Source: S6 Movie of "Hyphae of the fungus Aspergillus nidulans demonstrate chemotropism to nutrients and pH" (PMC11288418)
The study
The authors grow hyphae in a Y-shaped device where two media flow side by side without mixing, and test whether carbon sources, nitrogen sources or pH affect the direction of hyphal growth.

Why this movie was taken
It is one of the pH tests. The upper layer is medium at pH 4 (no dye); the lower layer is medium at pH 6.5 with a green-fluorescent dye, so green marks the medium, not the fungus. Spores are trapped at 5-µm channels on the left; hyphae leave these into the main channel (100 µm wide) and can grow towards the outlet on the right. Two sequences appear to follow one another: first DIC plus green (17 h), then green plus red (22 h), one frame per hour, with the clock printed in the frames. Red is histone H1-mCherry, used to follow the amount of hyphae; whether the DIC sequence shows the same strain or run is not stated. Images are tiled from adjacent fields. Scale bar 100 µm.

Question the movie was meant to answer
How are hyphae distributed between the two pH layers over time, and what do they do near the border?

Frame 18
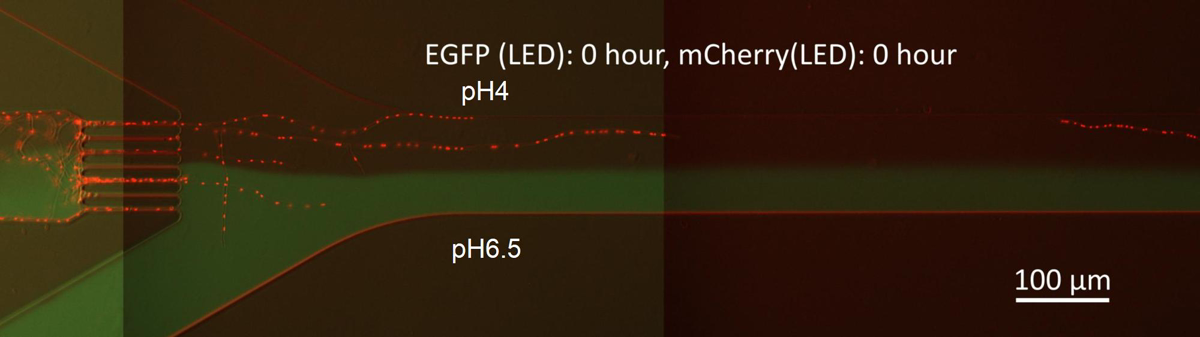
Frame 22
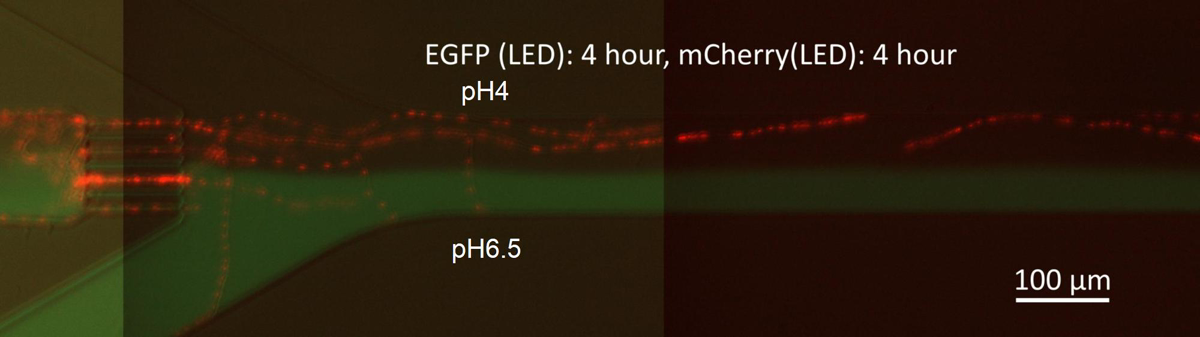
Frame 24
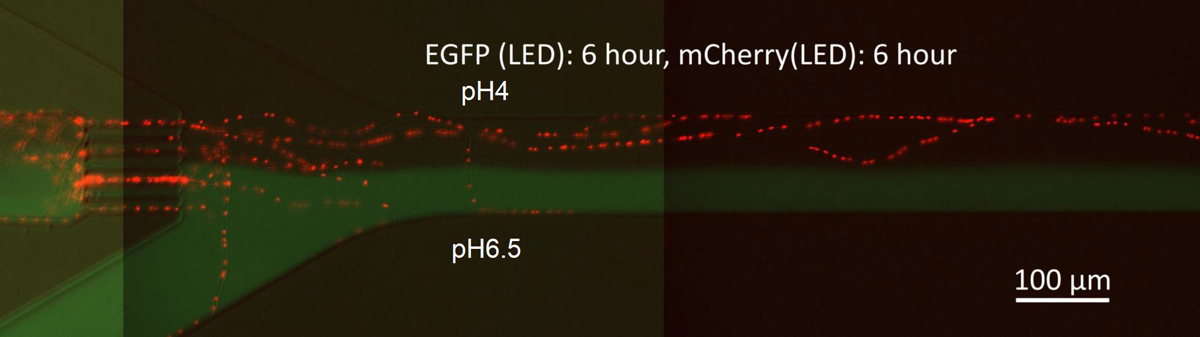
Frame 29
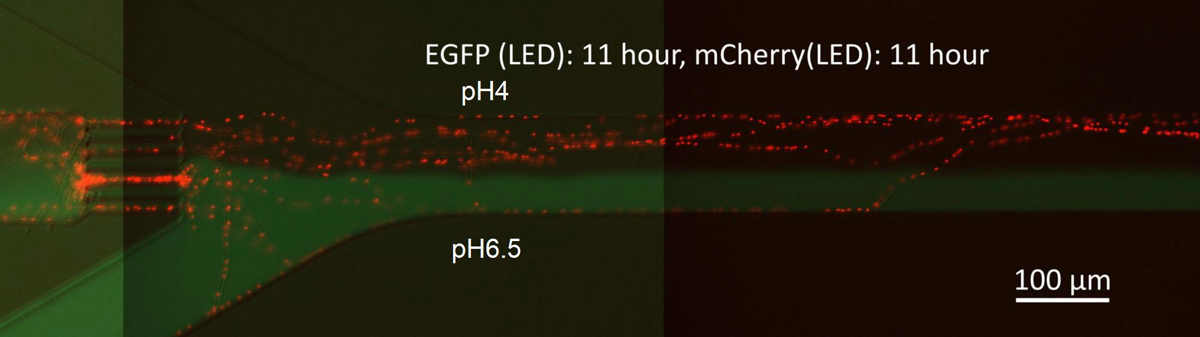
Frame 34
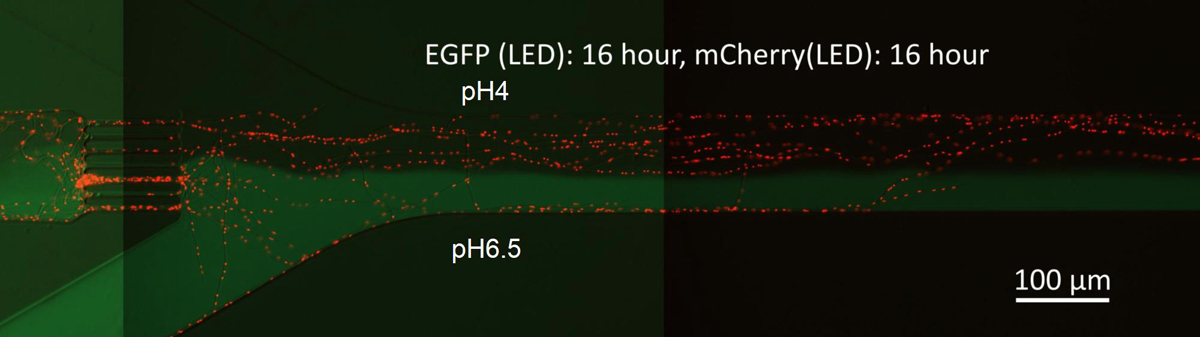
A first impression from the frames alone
The medium border moves toward the pH 4 side at the entrance as the pH 4 mycelium thickens. Seen: beside the channel exits the dye edge first lies nearly flat, but from about mCherry hour 13 it bulges into the former pH 4 zone by roughly 10 µm, then falls back farther along the channel. Inference: hyphae crowding the pH 4 stream may raise its resistance, so the other stream expands. Parts of hyphae that have not moved could then be counted as having entered pH 6.5, and the fungus would be altering the gradient it is tested against. The notes report a rougher edge but not this local displacement.

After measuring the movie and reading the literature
Growing fungus probably bends the border between media
In one device run, as the fungus filled the channel, the border between the acidic and near-neutral streams shifted toward the acid side at the entrance but the opposite way farther along, in each place away from the side holding more fungus, which suggests (without a fungus-free control) that the hyphae redirect the flow.

The border really moves, but this is one run with no fungus-free control, so the cause is inferred. Just outside the spore channels the dye edge stays put for eleven hours of the red sequence. It then rises into the pH 4 zone, in 11 of 11 frames from 12 h on, by 13 um on average at the peak position and 19 um at most. Drift, focus and stained hyphae do not explain it. The DIC half is the same run offset by four hours, so it is not a second example.

The first reader missed that farther along the border moves the opposite way: into pH 6.5 in all 11 of those frames, by 2.5-9 px, so the acid stream widens there. The proposed route, acid-side crowding letting the other stream expand, therefore fails. The bulge lies beside a dense fan of hyphae on the pH 6.5 side, and the border falls where acid-side hyphae dominate.

The likeliest reading is local obstruction: a stream slowed by hyphae needs more width to carry its flow. A one-parameter flow model driven by measured nuclei gives both directions (r = 0.94; RMSE 2.8 px against 6.8 px for no change); mirroring the mycelium reverses the prediction. Fitted on one region or period, it predicts the other better than no change does.

Several measurements go against it. The model misses the sudden step at 12 h, does poorly before 12 h, underpredicts the late downstream shift, and captures little shape within each held-out region. A simple bin correlation is strong at 12-14 h (rho 0.89) but only 0.56, p = 0.09, later. A pressure-fed version also gives both signs, with a worse fit. A drifting pump alone would move the border one way everywhere, yet may contribute. An altered stagnation zone at the channel exits could help make the entrance step.

For the paper's conclusion the effect is small. In frames 33-40 the moved border reassigns 1-14 of 141-190 entrance nuclei to pH 6.5, and 7-29 of 325-489 channel nuclei to pH 4 (5 go the other way in the last frame). The acid-side share of channel nuclei in that frame is 0.79 by the true border, 0.76 by the original one and 0.70 by a straight midline, so acid preference survives.

Fig 3F and S3D show the displaced edge without comment. That a more resistive stream widens is established (PMC7142492, opened), as is hyphal blocking of channels (PMC8548513, opened). What remains new is the place-dependent border shift accompanying a growing mycelium, seen once.

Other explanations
1. Pump-ratio drift alone: model gives the same sign at all x (+4.5 to +8.3 px), against opposite signs in 11 of 11 frames. Cannot be sole cause (0.05), but common jitter and the underpredicted downstream excess suggest it contributes.
2. Stagnation zone or leakage at the spore-channel exits (inlet c plugged; dye in the trap), or a sudden rearrangement of the fan: would suit the abrupt step at 12 h that the density model misses; does not explain the downstream widening. 0.15 as main cause of the entrance bulge.
3. Reader's mechanism (pH 4 resistance lets pH 6.5 expand): where pH 4 is most crowded the border moves into pH 6.5. Even in the extreme pressure-fed model the pH 4 share of flow rises (0.502 to 0.529). 0.04.
4. Focus, drift, scaling, or dye bound to hyphae: not supported by registration, width and fill level. 0.02.
5. Acid quenching of the dye by the fungus: would erode the green side only, while the entrance gains green. 0.04; minor downstream contribution not excluded.

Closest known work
PMC7142492 (opened): two co-flowing streams at equal syringe-pump flow; the more viscous stream occupies more width, with viscosity ratio = width/(1-width). Same principle (the more resistive stream widens at imposed flow); differs in using uniform fluid viscosity, with no organism and no change along the channel.
PMC8548513 (opened): hyphae block PDMS channels and restrict bacteria and substrate, called fungal habitat modification. Same: hyphae alter the device environment; differs: static medium, no streams or border.
PMC11288418 (source, opened): same run, border shift visible but not described.
PMC2653636, PMC6597062, PMC11214183 (search abstracts only): border steering by flow rates; biofilm-flow interplay.
Left as new: a place-dependent, two-signed border shift accompanying mycelial growth in a two-stream tropism assay, in one run. Nine abstract-level searches found no report of it.

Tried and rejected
First segmentation failed in the straight channel, replaced in a check. First registration script crashed, rerun; its lower-wall fits were noisy (to 2.3 px), so the dye's lower boundary was used for correction. A check's late correlation (rho 0.93) included false hits on the bright wall and fell to 0.56 when these were excluded; not relied on. My first claim that sign alone proves imposed flow was narrowed after the pressure-fed model also gave both signs. Rejected as main cause: uniform pump drift, blur, dye binding, the reader's mechanism. Other movies lack dye and could not serve as controls.

